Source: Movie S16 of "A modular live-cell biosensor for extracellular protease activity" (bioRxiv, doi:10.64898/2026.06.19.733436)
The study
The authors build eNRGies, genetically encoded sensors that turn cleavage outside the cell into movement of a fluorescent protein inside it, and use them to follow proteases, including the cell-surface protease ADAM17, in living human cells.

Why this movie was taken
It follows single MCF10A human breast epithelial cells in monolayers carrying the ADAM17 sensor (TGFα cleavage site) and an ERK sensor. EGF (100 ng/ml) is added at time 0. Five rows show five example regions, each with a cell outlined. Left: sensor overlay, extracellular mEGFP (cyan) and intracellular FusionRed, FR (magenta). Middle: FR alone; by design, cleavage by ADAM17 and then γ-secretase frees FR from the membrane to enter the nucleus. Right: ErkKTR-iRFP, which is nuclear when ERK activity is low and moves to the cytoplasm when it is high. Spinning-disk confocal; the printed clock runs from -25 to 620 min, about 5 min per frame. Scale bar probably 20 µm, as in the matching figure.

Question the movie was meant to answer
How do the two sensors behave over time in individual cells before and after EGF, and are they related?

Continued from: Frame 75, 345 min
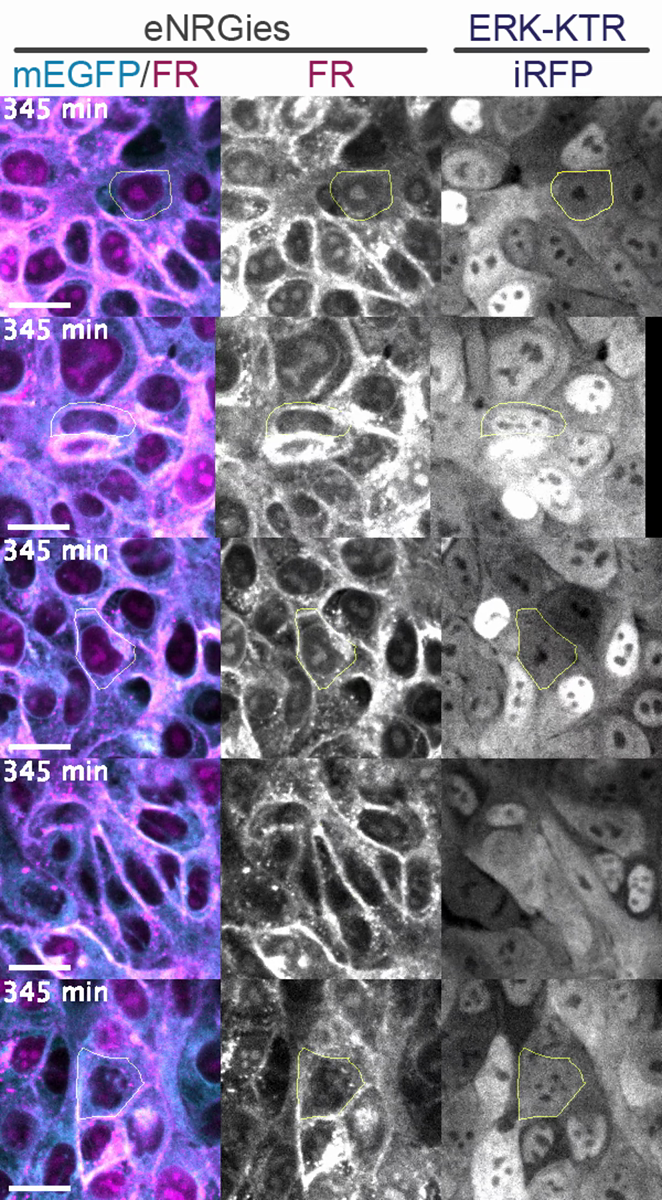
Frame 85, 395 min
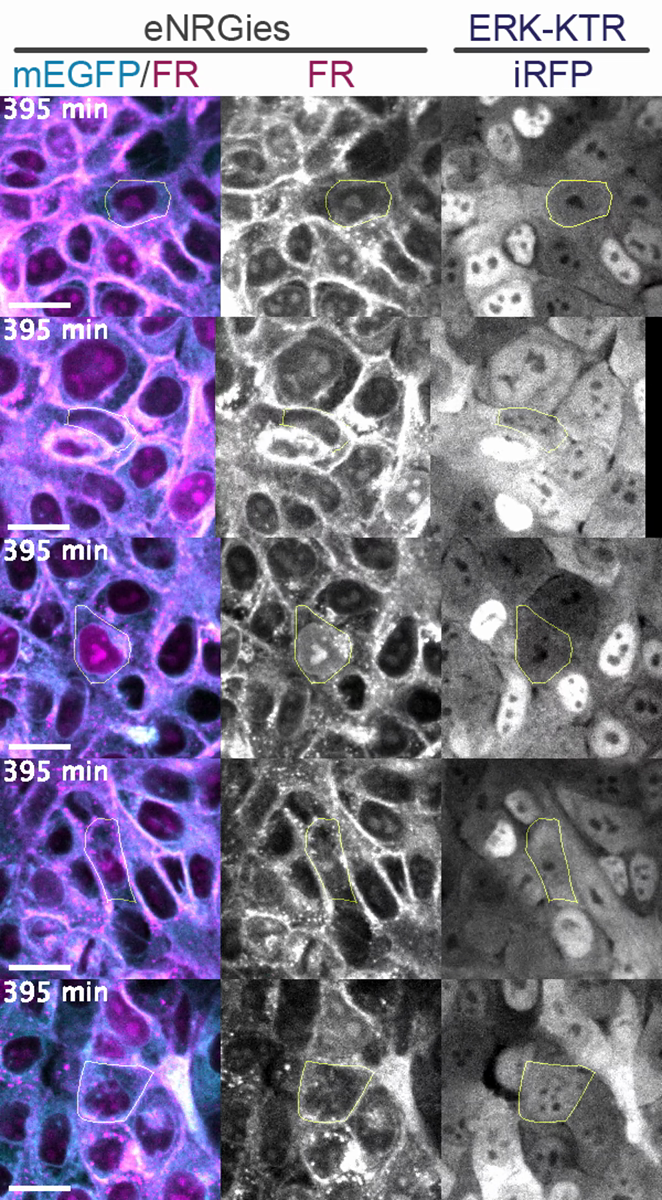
Sustained ERK activity now produces the clearest late build-up of freed FR. In row three, the outlined cell keeps KTR low in its nucleus throughout, about 100 min after its third activation began, and FR brightens strongly in the nucleus and nucleoli, especially from about 360-370 min. Several neighbours with KTR-filled nuclei keep FR-dark ones, which strengthens the link between ERK duration and cleavage.

Row one pauses: KTR returns to its nucleus at about 365-385 min and is expelled again by 395, with nuclear FR at a low after its slow fall. ERK also restarts in row two, where the right neighbours lose nuclear KTR from about 380 min and the outlined cell by 395; its nucleus stays FR-poor, as expected so early. Row five's outlined cell, with KTR even since about 330 min, gains faint nucleolar FR from about 365. In row four, the nucleus inside the outline gains faint FR by 385-395 min with KTR below the cytoplasm, but it came into view only at about 370-385, so it may not be the FR-dark nucleus followed before.

Two cell-shape events stand out. Left of row five's outlined cell a neighbour enters mitosis: its nucleus disperses by 375 min, it rounds up, and a chromosome bar shows at 380. In row two the outlined nucleus is bent over the compact cell, and from about 360 min a sensor-lined border appears to run on around that cell, an arrangement that resembles one cell enclosing another.

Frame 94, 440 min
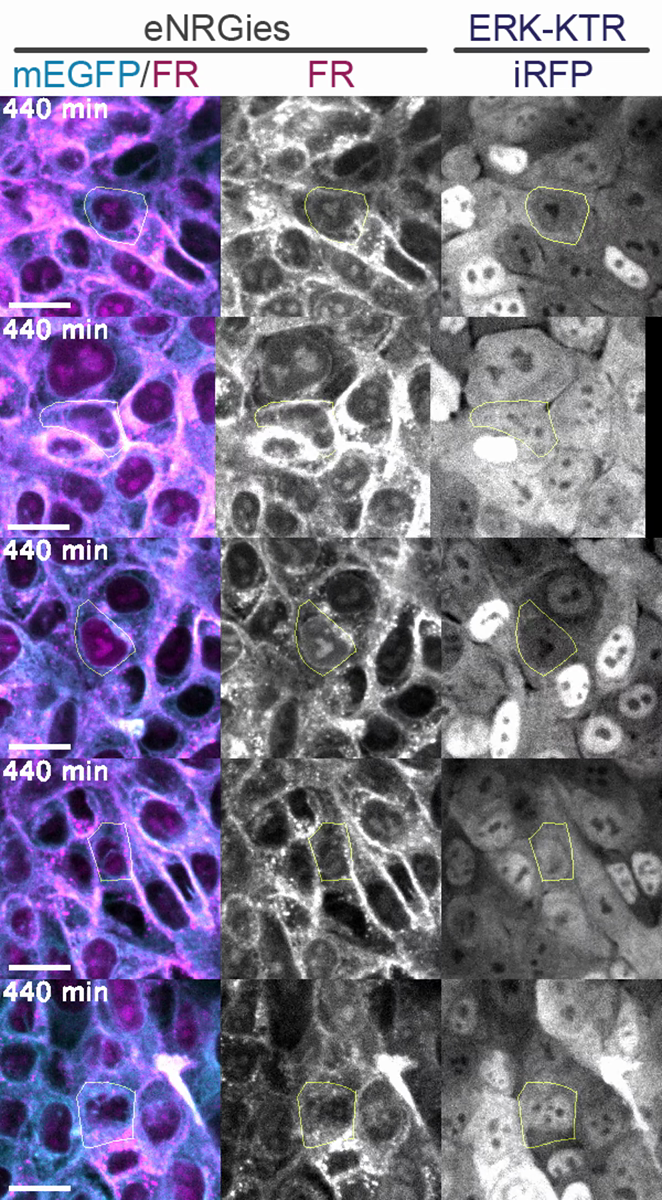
ERK activity is spreading through parts of the sheet, and FR follows where it persists. In row two, the right-hand and lower neighbours that lost nuclear KTR now show FR in their nuclei and nucleoli, about an hour after the restart around 380 min. The outlined cell gains little, while the compact cell it bends around keeps intensely nuclear KTR. Row one, with KTR low again since 395 min, has gained no FR yet. This supports the ERK-to-cleavage lag but shows that yield differs between cells.

More cells join: neighbours left of the outlined cells in rows one and four lose strongly nuclear KTR between about 415 and 425 min. Locally shed ligand could cause this, though spontaneous ERK pulses are equally possible.

In row three, the outlined nucleus dims in FR by about a third from its peak while its KTR remains low, so loss can overtake supply before ERK clearly shuts off; perhaps cleavable surface sensor is depleted. Its upper neighbour regains nuclear KTR. Row five's outlined KTR becomes modestly more nuclear and its faint nucleolar FR fades. There, the gap beside the neighbour that entered mitosis closes by about 410 min; the cell is out of the plane, so its daughters are not resolved.

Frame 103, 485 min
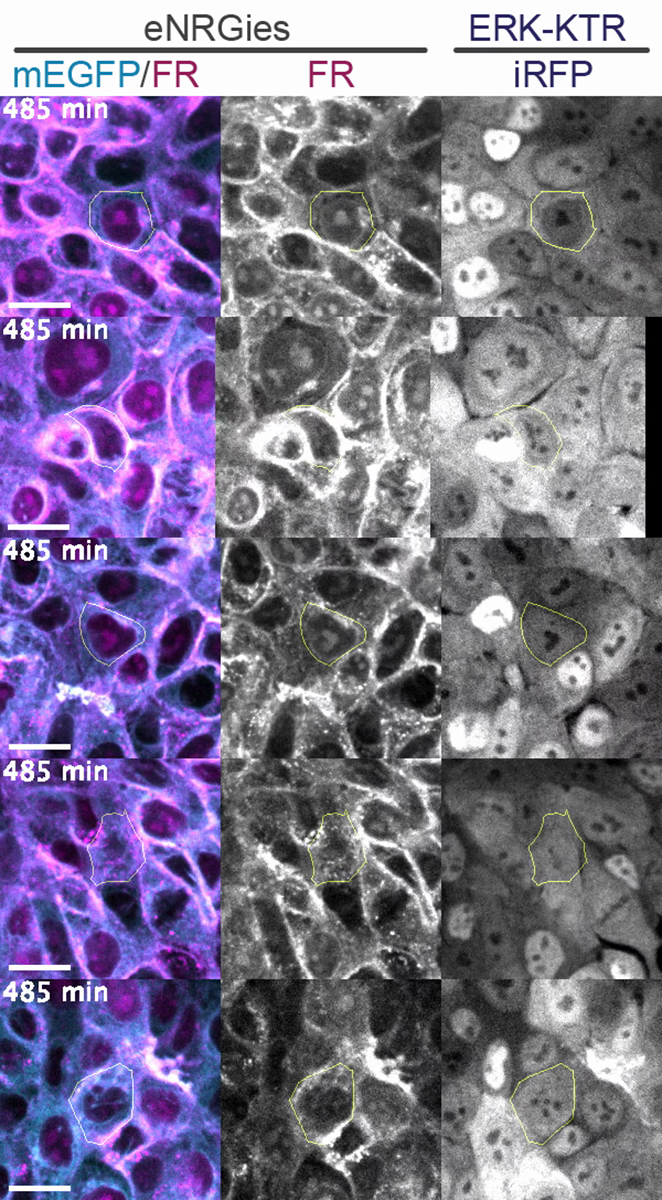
ERK stays on in row one and freed FR finally follows, while row three loses its FR. Row one's nucleus has been darker in KTR than its cytoplasm since about 395 min, and nuclear and nucleolar FR begin to climb only from about 465 min, a lag of roughly 70 min and longer than after its earlier activations. A lower-right neighbour empties its KTR-filled nucleus.

In row three FR keeps falling, to well under half of its peak by 485 min. KTR is still cytoplasmic until about 465 min and then moves closer to even, so part of the loss precedes any drop in ERK activity.

Row two's outlined cell remains FR-poor with nearly even KTR. Its nucleus is now a sharp crescent around the compact cell, which sits inside its own sensor-lined ring, while a second border seems to enclose both. In other epithelial cells a crescent host nucleus around a rounded inner cell marks entosis (PMC5624876); that fits here, but one optical plane cannot exclude close wrapping. The compact cell's KTR-filled nucleus becomes patchy with dark specks from about 455 min, suggesting injury or degeneration.

A lower-right neighbour there probably divides: FR disperses from its nucleus by 445 min, then a rounded cell with an FR-excluding chromosome mass appears before it flattens again. Row four's nucleus is now too indistinct to score. Row five's outlined KTR moves back toward even without FR gain, while its left neighbour's KTR becomes strongly nuclear, so ERK is falling there.

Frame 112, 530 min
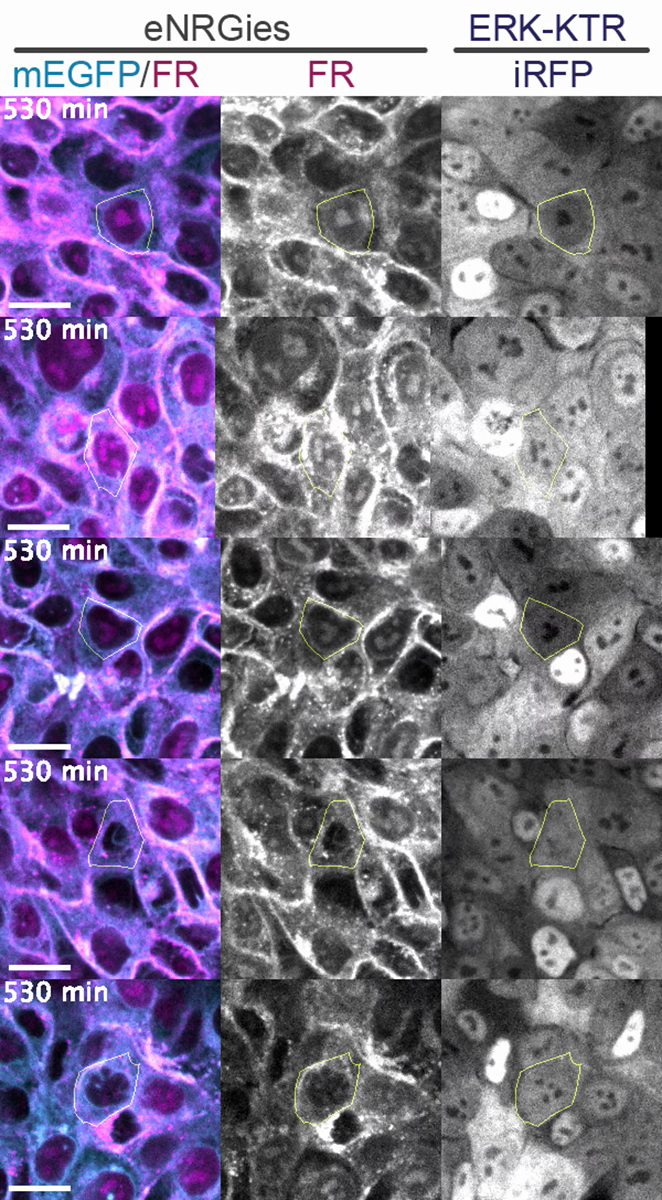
ERK activity in the sheet remains patchy, and cells keep switching it on and off locally. In row one, two neighbours to the left lose intensely nuclear KTR between about 515 and 525 min, whereas the cell below row four's outlined one gains nuclear KTR and stays FR-dark, so ERK is falling there.

Row one's outlined cell keeps KTR low and FR high in its nucleus, consistent with cleavage continuing. In row three, FR dims further although KTR is again clearly cytoplasmic, suggesting that loss can outpace supply while ERK is active; its right neighbour gains nuclear and nucleolar FR.

Row two's nucleus, which can be followed frame by frame, changes from an FR-poor crescent to an oval with FR-rich nucleoli between about 495 and 520 min as the compact cell shifts aside. Delayed cleavage is plausible, since KTR has been near even there since 395 min, though the change of shape and focus could contribute. The compact cell loses its ring-like border, fills with FR-bright granules, and its KTR surrounds dark specks; this favours degeneration over chromosome condensation for division. Row four's nucleus reappears FR-dark with even KTR, while row five's outlined cell changes little.

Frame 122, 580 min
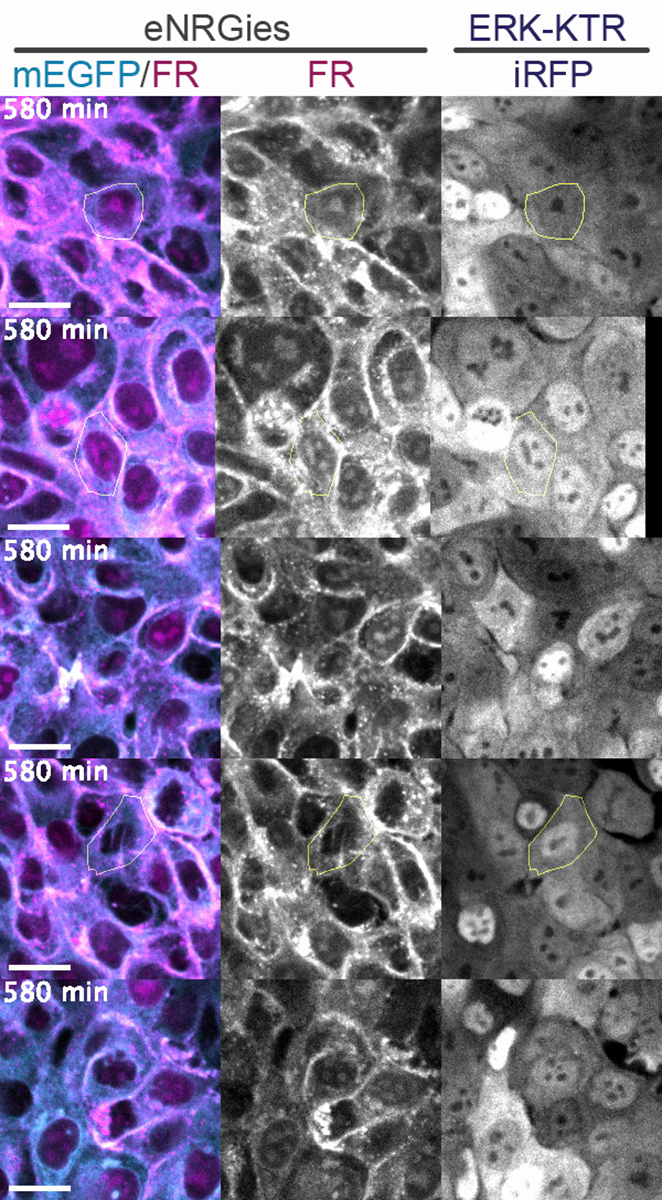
ERK activity is now falling in several cells, but freed FR outlasts it. In row two, the outlined cell shifts to modestly nuclear KTR and its right-hand neighbours to clearly nuclear KTR by 580 min, while their nuclei and nucleoli keep much of their FR; the outlined cell has lost about a quarter of its peak, as expected if FR decays slowly. Row three's right neighbour does the same. Row four's outlined cell also regains nuclear KTR from about 570 min but has no FR to lose; fine sensor-bearing lines crossing its dark nucleus are probably nuclear-envelope folds. Row five's KTR starts to become nuclear at about 575 min.

Row one's outlined cell shows the opposite state, with KTR low and FR retained, and a lower-left neighbour loses its KTR-filled nucleus around 555-565 min. Row three's outlined cell shows little change before its outline ends.

Row four's upper-right neighbour enters mitosis: its FR-rich nucleus empties between 565 and 570 min, leaving an FR-excluding rosette of chromosomes, probably prometaphase. This loss of nuclear FR reflects envelope breakdown, not slowed cleavage. Row two's compact cell keeps its dark specks without dividing, favouring degeneration over mitosis.

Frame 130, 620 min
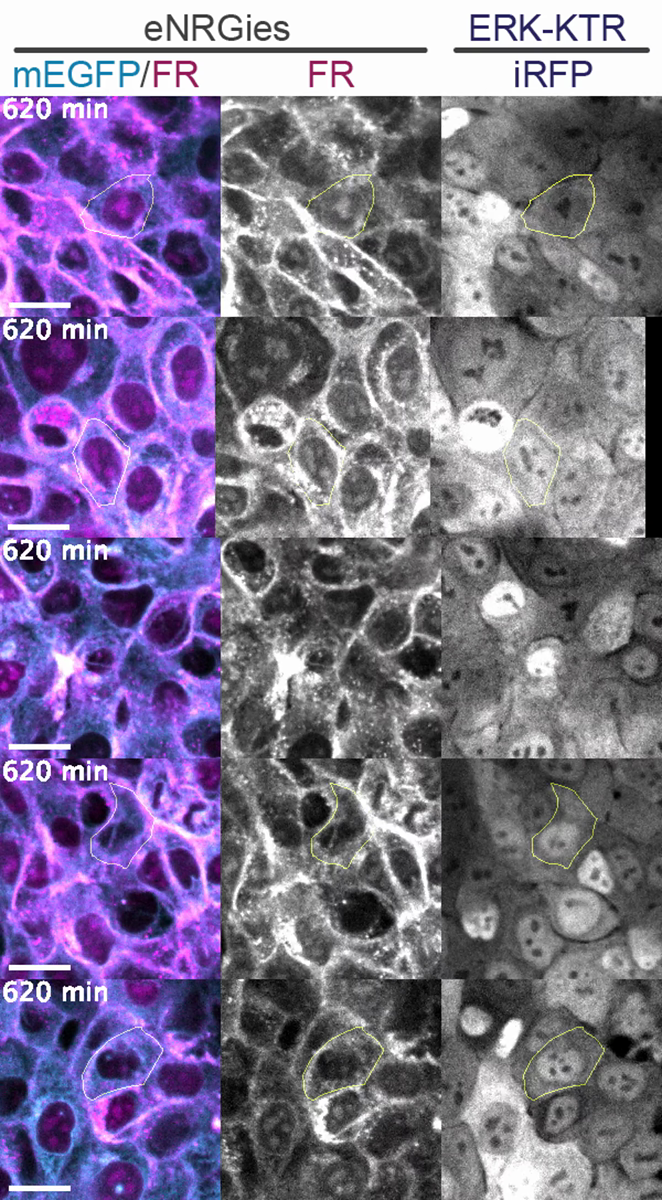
ERK activity restarts across a local group in row two, which ends the quiet phase seen there at 580 min. The right-hand neighbours lose their nuclear KTR between about 585 and 600 min, the upper one falling below its cytoplasm; the outlined cell follows only partly and is still mildly nuclear at 620. FR remains in these nuclei without a clear new gain, as expected if cleavage lags. Shed ligand could coordinate such a group, but the frames do not show it.

Row one's outlined cell keeps KTR low and FR high in its nucleus, consistent with continuing cleavage. Row four's keeps nuclear KTR and stays FR-dark. Row five's outlined cell, followed again, has moderately nuclear KTR and little FR. In row three, an upper neighbour becomes strongly KTR-nuclear by 595 min. The right neighbour's FR dims abruptly after 605, so a focus change is as likely as loss.

Row four's dividing neighbour completes its division: the chromosomes line up as a plate by 590-595 min, separate by 605, about 35 min after envelope breakdown, and a cleft divides the daughters by 610. Row two's compact cell now has one larger FR-excluding mass beside FR-bright granules, more like a dying cell than a dividing one.

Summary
EGF activates EGFR and, through Ras-Raf-MEK, ERK, which drives KTR out of nuclei. In other work MAP kinases stimulate ADAM17, partly by phosphorylating its partner iRhom2 (PMC5656746); here, ADAM17 and then γ-secretase cleavage should free FR to enter nuclei. Before EGF, all five outlined cells held nuclear KTR, and FR stayed mainly at borders and in puncta. Export had begun in some cells by the frame labelled 0 min, and by 5-15 min KTR had left the outlined nuclei in rows one, three, four and five. Row one's first pulse lasted only about 20 min and a second began at 65-75 min; row two's ERK switched on only at 105-115 min. FR rose from about 25-35 min in row three, about 50 min in row five, 85-95 min in row one, and later in rows four and two. This first FR wave mostly ebbed by 200-250 min, probably because loss exceeded supply, except in row two. ERK then switched on and off in single cells and small groups. Row three's third activation (280-295 min) lasted hours; its nuclear FR peaked around 375-410 min and then fell. At 620 min the sheet was still mixed: row one kept ERK active and FR high, while row four was KTR-nuclear and FR-dark.

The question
Yes, but not one-to-one. KTR reports ERK within minutes, while nuclear FR lags by tens of minutes, outlasts ERK and seems to reflect activity duration. Row one shows this well: a short pulse (0-25 min) gives no FR, longer activations from about 70, 220 and 395 min are each followed by FR, and its two traces match best with FR about 30 min behind. Row three agrees: FR rises after EGF, barely after a short pulse (190-225 min) and strongly during sustained activity (280-395 min). Exceptions are row two's FR loss with even KTR (295 min) and row three's fall while KTR stays cytoplasmic; rows four and five show little overall correlation, and row four's identity is uncertain after about 370 min. The authors' companion movie, Movie S15, supports causation at sheet level. With EGF, FR rises in nuclear areas only with the cleavable sensor. Gefitinib and MEK inhibition block both the early KTR export and the FR rise, whereas γ-secretase inhibitor DAPT and ADAM17 inhibitor TMI block the FR rise although KTR still leaves nuclei. Five chosen cells cannot give the strength of the single-cell relation.

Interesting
1. Neighbours sometimes activate ERK together or in sequence (row three, 265-295 min; row two, 585-620 min). Shed TGFα-like ligand could relay the signal, and MCF10A cells do pass ERK waves through metalloproteinase and EGFR signalling around dying cells (PMC11308913). Against it, strong EGF was added to the whole sheet and probably remains, and in Movie S15 average ERK activity stays raised under ADAM17 inhibition. Confidence is low. Test whether ADAM17 inhibition or EGFR-ligand blockade reduces neighbour correlations.

2. Row three's nuclear FR falls by more than half between about 410 and 480 min and again by 530, mostly while KTR stays cytoplasmic. Cleavable surface sensor may run out, or ADAM17 may desensitise. The dimming is clear, its cause is not. Measure surface mEGFP, FR half-life and fresh sensor delivery, and compare with a non-cleavable sensor.

3. In row two, the outlined nucleus bends into a crescent over a compact, ring-bordered cell from about 340-360 min, and a second border seems to enclose both. The compact cell turns patchy and granular from about 455 min, and from 500-520 min the outlined nucleus is oval again beside it. This resembles entosis, in which inner cells are mostly degraded but some escape (PMC5624876); confidence is moderate to low from one plane. Z-stacks with membrane, death and lysosome markers would distinguish engulfment from squeezing, and ROCK inhibition would test entosis.

